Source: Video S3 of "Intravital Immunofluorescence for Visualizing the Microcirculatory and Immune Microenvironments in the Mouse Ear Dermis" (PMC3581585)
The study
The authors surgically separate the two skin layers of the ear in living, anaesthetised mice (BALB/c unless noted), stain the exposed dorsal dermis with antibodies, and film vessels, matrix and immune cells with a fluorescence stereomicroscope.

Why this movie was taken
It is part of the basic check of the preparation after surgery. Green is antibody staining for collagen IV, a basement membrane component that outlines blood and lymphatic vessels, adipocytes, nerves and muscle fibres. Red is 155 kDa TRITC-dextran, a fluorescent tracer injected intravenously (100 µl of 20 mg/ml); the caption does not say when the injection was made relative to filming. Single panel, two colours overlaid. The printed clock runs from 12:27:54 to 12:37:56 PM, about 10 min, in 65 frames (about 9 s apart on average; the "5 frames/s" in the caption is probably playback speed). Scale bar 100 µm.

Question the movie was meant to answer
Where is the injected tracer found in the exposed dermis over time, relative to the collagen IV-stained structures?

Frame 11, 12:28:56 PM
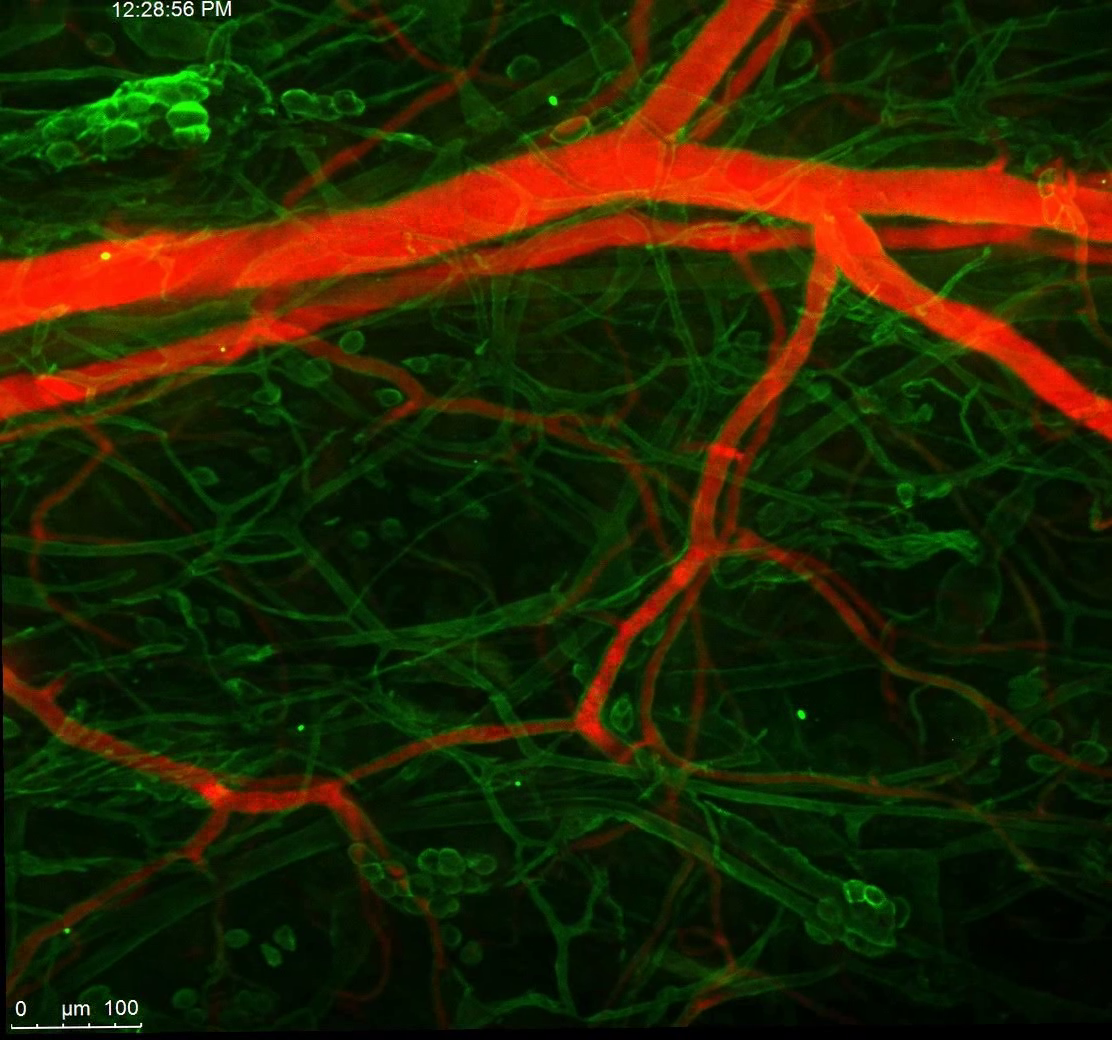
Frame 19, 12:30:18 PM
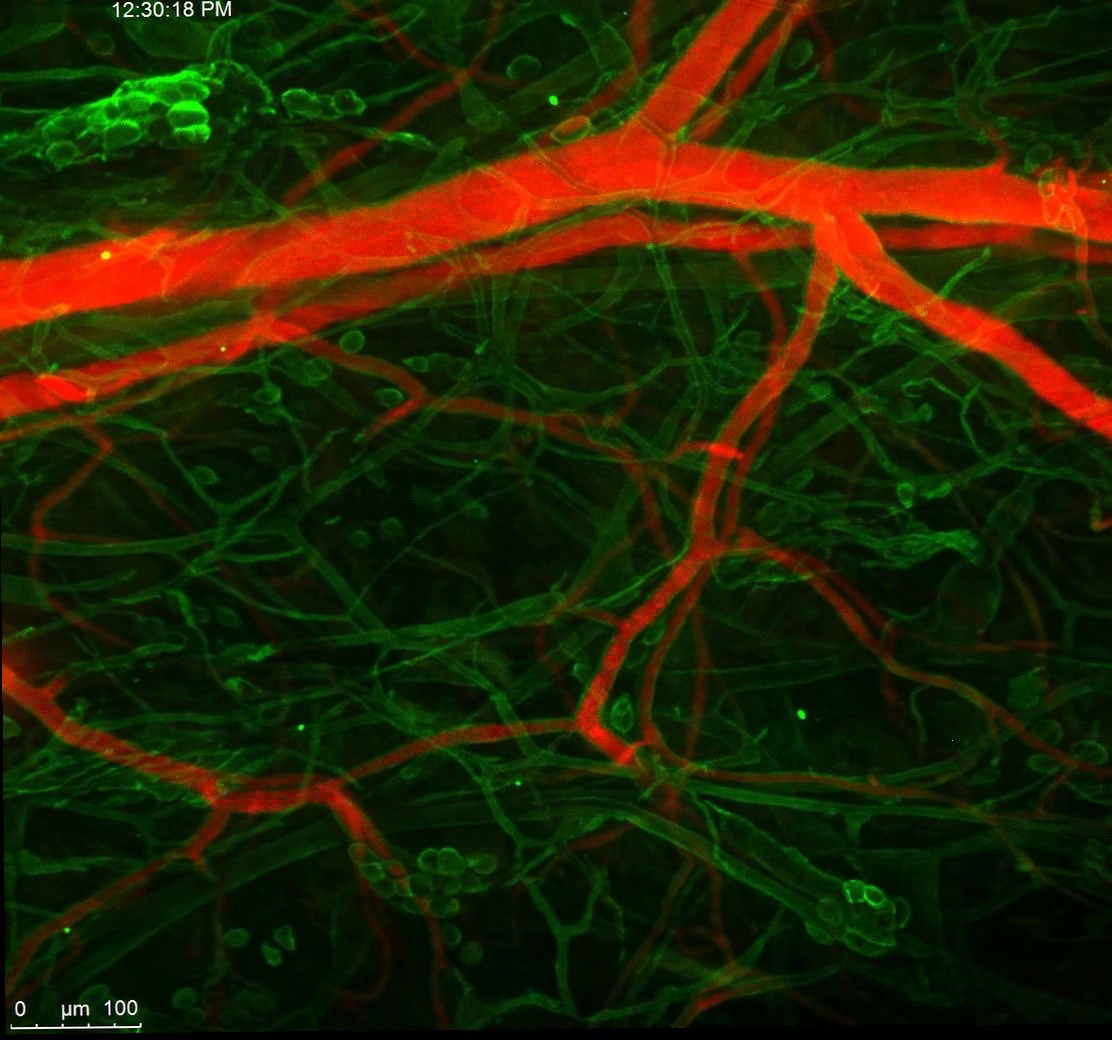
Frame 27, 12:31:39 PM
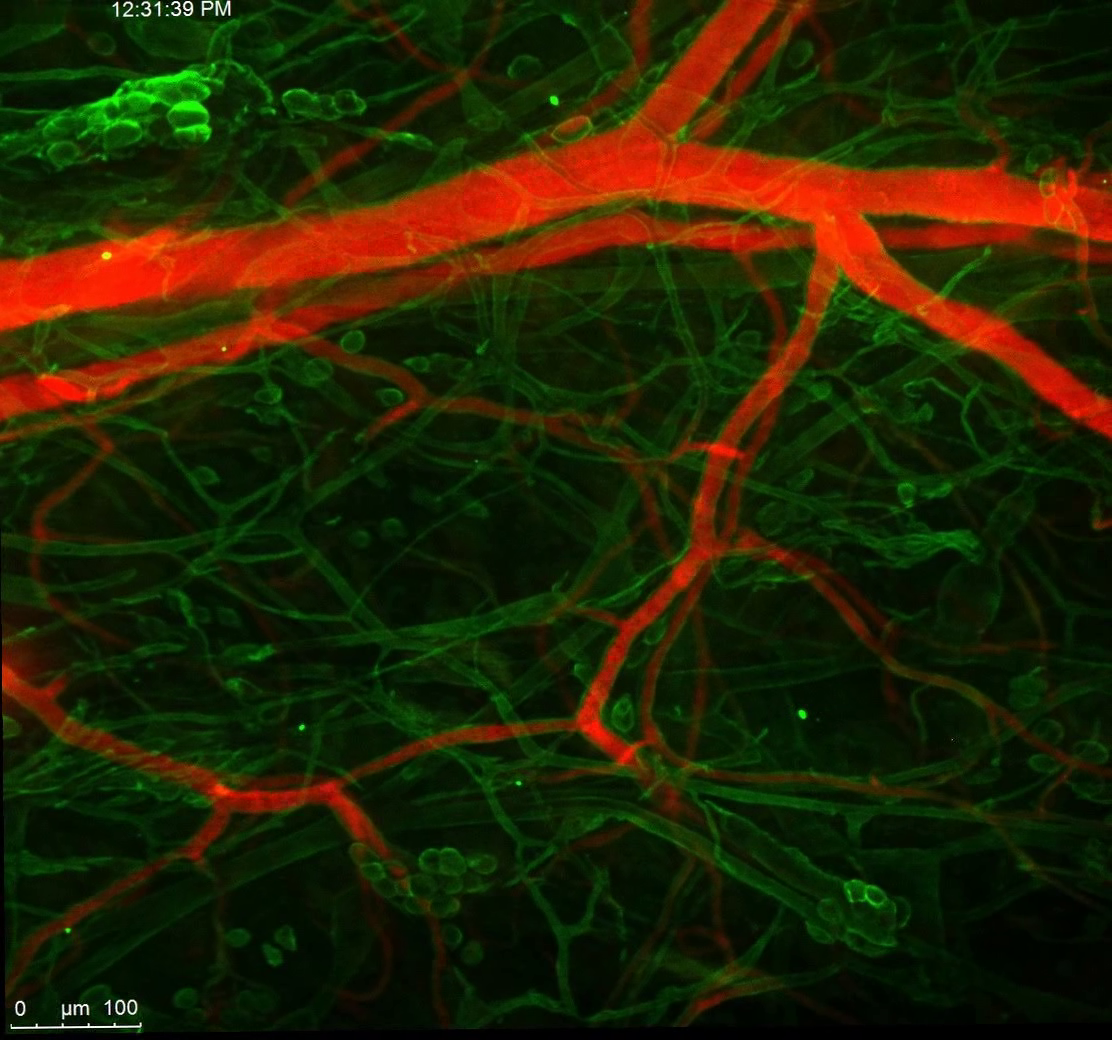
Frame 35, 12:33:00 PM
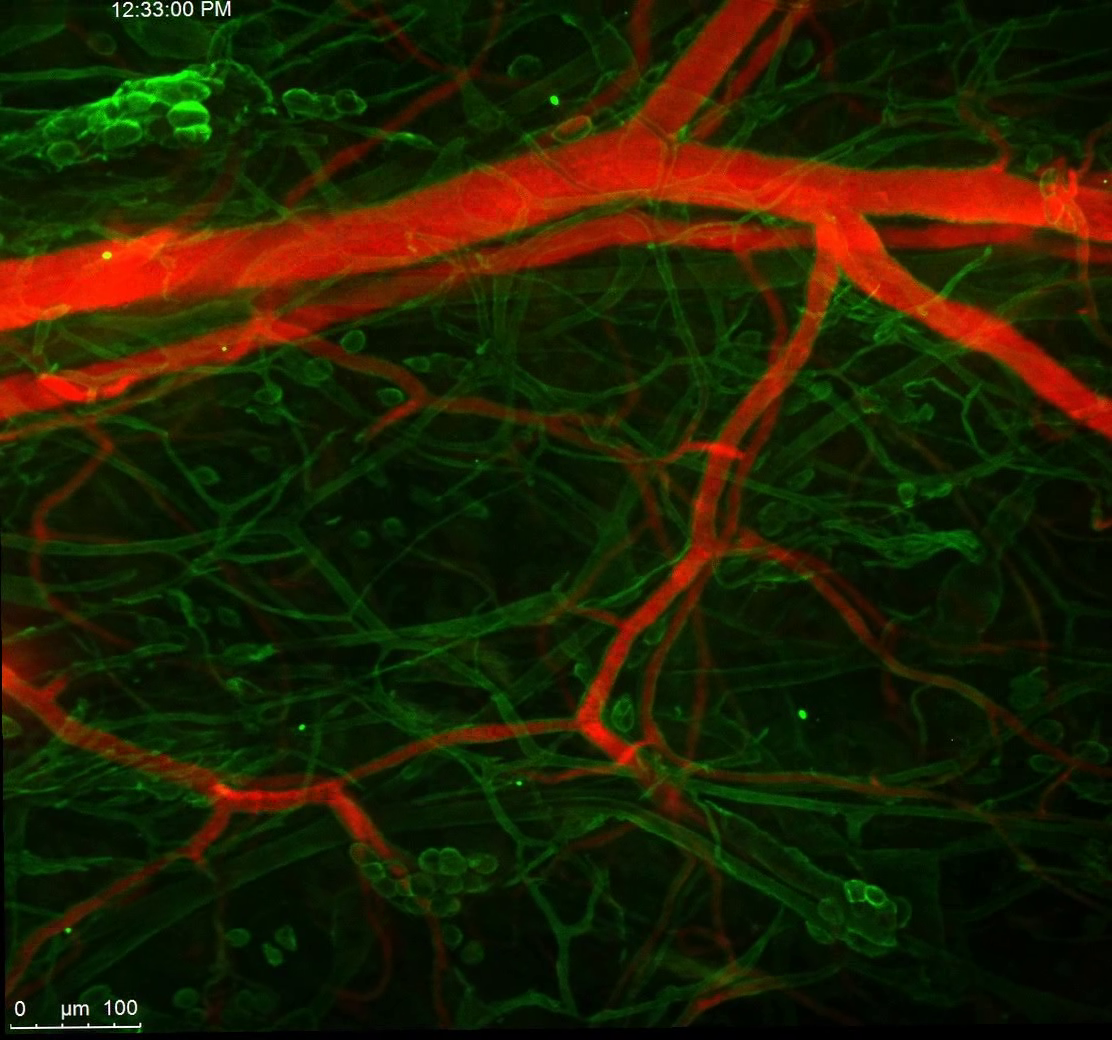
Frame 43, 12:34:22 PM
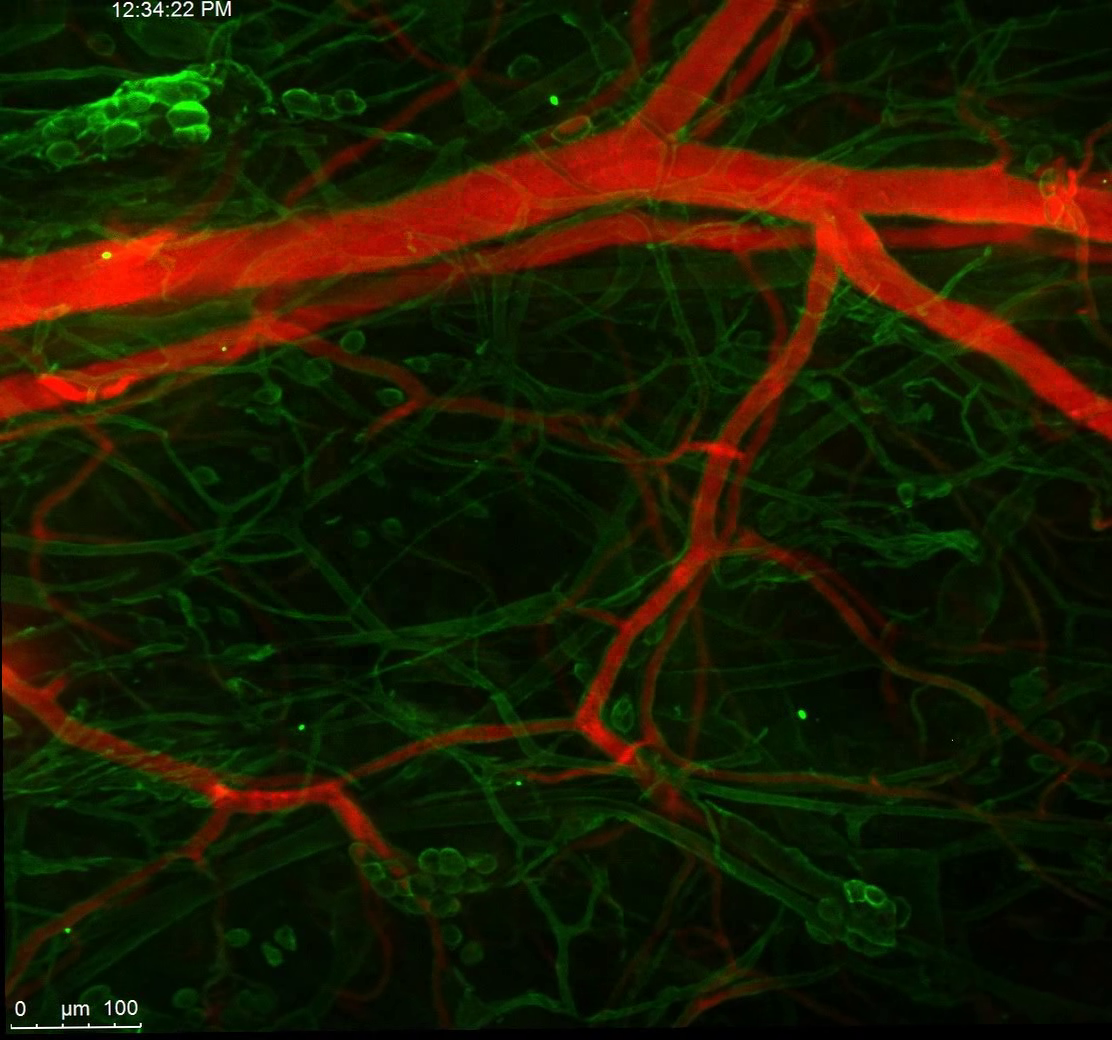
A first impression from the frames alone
One site gains a spreading dextran haze that then stops growing. Seen: soft-edged TRITC-dextran signal builds beside one vessel from about 12:28:40, spreads outward, and stops growing by about 12:33, while nearby matrix gains no comparable haze. Short spiky projections appear at the same place. Known: intact endothelium largely retains 155 kDa dextran over minutes. Inference: a focal injury or leaky venular segment that later sealed, or a leak balanced by drainage. The spikes could be capillary stubs or tracer tracking along fibres. The arrest is the interesting part, because plasma tracer remains available in the adjoining vessel.

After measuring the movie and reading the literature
Small vessel leak slows; sealing not shown
Injected dye leaks from one spot on a small vessel in a surgically opened mouse ear; its spread slows, as dye from an open or weakening leak would, and a later optical dimming of the picture exaggerates this, so the movie does not show that the vessel sealed.

A dextran of 155 kDa should mostly stay inside healthy vessels for minutes. In this movie one short stretch of a small vessel, at the left edge of the picture, does not hold it. Within 10-20 s of the tracer's appearance red signal begins to spread into the tissue on both sides of the vessel. Beside the vessel it rises from 12 to 84 grey levels by frame 39, while distant matrix stays near 5. Rings close to the source fill before rings further out, and collagen IV shows little drift or loss of sharpness. This is a real leak, at one site in one mouse.

The reader's main interest was its arrest by 12:33. Growth does slow, but a stop is not shown. Spread from a small constant source slows by itself. With the source on the vessel at the field edge, a model with the leak left open describes frames 7-43 better than forced closure at 250, 285 or 320 s, and the fit recovered simulated closures. That result depends on assumptions. Over two sides of the vessel, six source positions and two corrections, closure at 285 s fits worse than an open leak in 17 of 24 fits, but closure at 320 s fits better in 14 of 24. A partly reduced source fits better in all 24, with 22-89% of its strength remaining and never zero. The leak may therefore have weakened; falling tracer in the vessel could be part of this.

The later frames cannot be read at face value. From about frame 27 a dimming front with finger-like edges crosses the field, reaching the leak at frames 43-45. It lowers the collagen IV stain and the tracer together, so it is optical. A fluid film or air boundary under the coverslip would do this, but that cause is inferred. If ignored, it yields a false closure near five minutes. Correcting for it leaves roughly flat, uncertain values.

The spike beside the haze is most likely a filled capillary stub: sharp and present almost from the start. The one comparison site measured has a spike but no growing haze.

The source paper already reports focal leaks from vessels damaged by this surgery and marks them in Fig. 1e. It does not plot this site. Single-site leaks ending after 6-12 min are described after VEGFA in PMC6048163, and transient local leaks in PMC5976979. None of the three other movies opened captures a leak's onset.

The leak is real and ordinary for this preparation. Sealing is untested; it would need a second tracer colour after the plateau and a wider field.

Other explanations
1. Complete sealing by about 12:32:50 or earlier: about 8%. Worse than an open source in 17 of 24 fits at 285 s and 20 of 24 at 250 s.
2. Complete sealing later, from about 12:33:25: about 15%. For: 320 s closure beats an open source in 14 of 24 fits; PMC6048163 reports leaks ending on this timescale. Against: the residual source was never zero in 24 fits, and the best-placed source above the vessel prefers open. Later data are spoiled by the dimming front.
3. Open leak balanced by lymphatic drainage: overlaps with the best explanation, not separable. For: a loss term improves the corrected pre-front fit. Against: its sign flips in raw data, and no tubular structure is seen filling near the haze. S4 shows drainage occurs in this preparation.
4. Deep vessel or focus change: below 5%. Near precedes far, drift is small and sharpness holds.
5. Cause of the dimming front: it affects static collagen IV and tracer together, so it is optical. Moving fluid film or air boundary under the coverslip is inference; bleaching (Fig. 2c: smooth decay) would not advance as a front.
6. Spikes as tracer tracking along fibres: unlikely; filled capillary stubs are more likely, from one stub by the haze and one measured comparison site.

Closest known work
Nearest: PMC3581585 (source, opened): focal dextran leaks from surgery-damaged vessels in the same preparation; no single-site kinetics.
PMC6048163 (passages opened): leakage at single sites after VEGFA, with the maximum read as closure and leakage lasting 6-12 min, about 6 min for larger dextran in venules. Same timescale and kind; differs in stimulus and in multiphoton kymographs.
PMC5976979 (passages opened): transient, local, repeated dextran leaks in cremaster venules after fMLP; differs in tissue and stimulus.
PMC4368817 (opening only): modelling of dextran extravasation in skin after electroporation.
Left as new: only the kinetics of this one site, which are not decisive.

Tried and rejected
Drift, focus and duplicate-frame checks: f1-5 are near-identical pre-tracer frames and f65 nearly repeats f64; neither affects the claim. Normalising by vessel mask or adjacent vessel: unsafe, since the vessel is saturated early and its signal falls. Before the front 3D source models fit worse than thin-sheet (2.71 against 1.48), but over all corrected frames a 3D open source fits better (2.59 against 3.84). S4 as a replicate: leak region already filled. My first, stronger claim that closure by 12:33 is nearly excluded: withdrawn after a check.

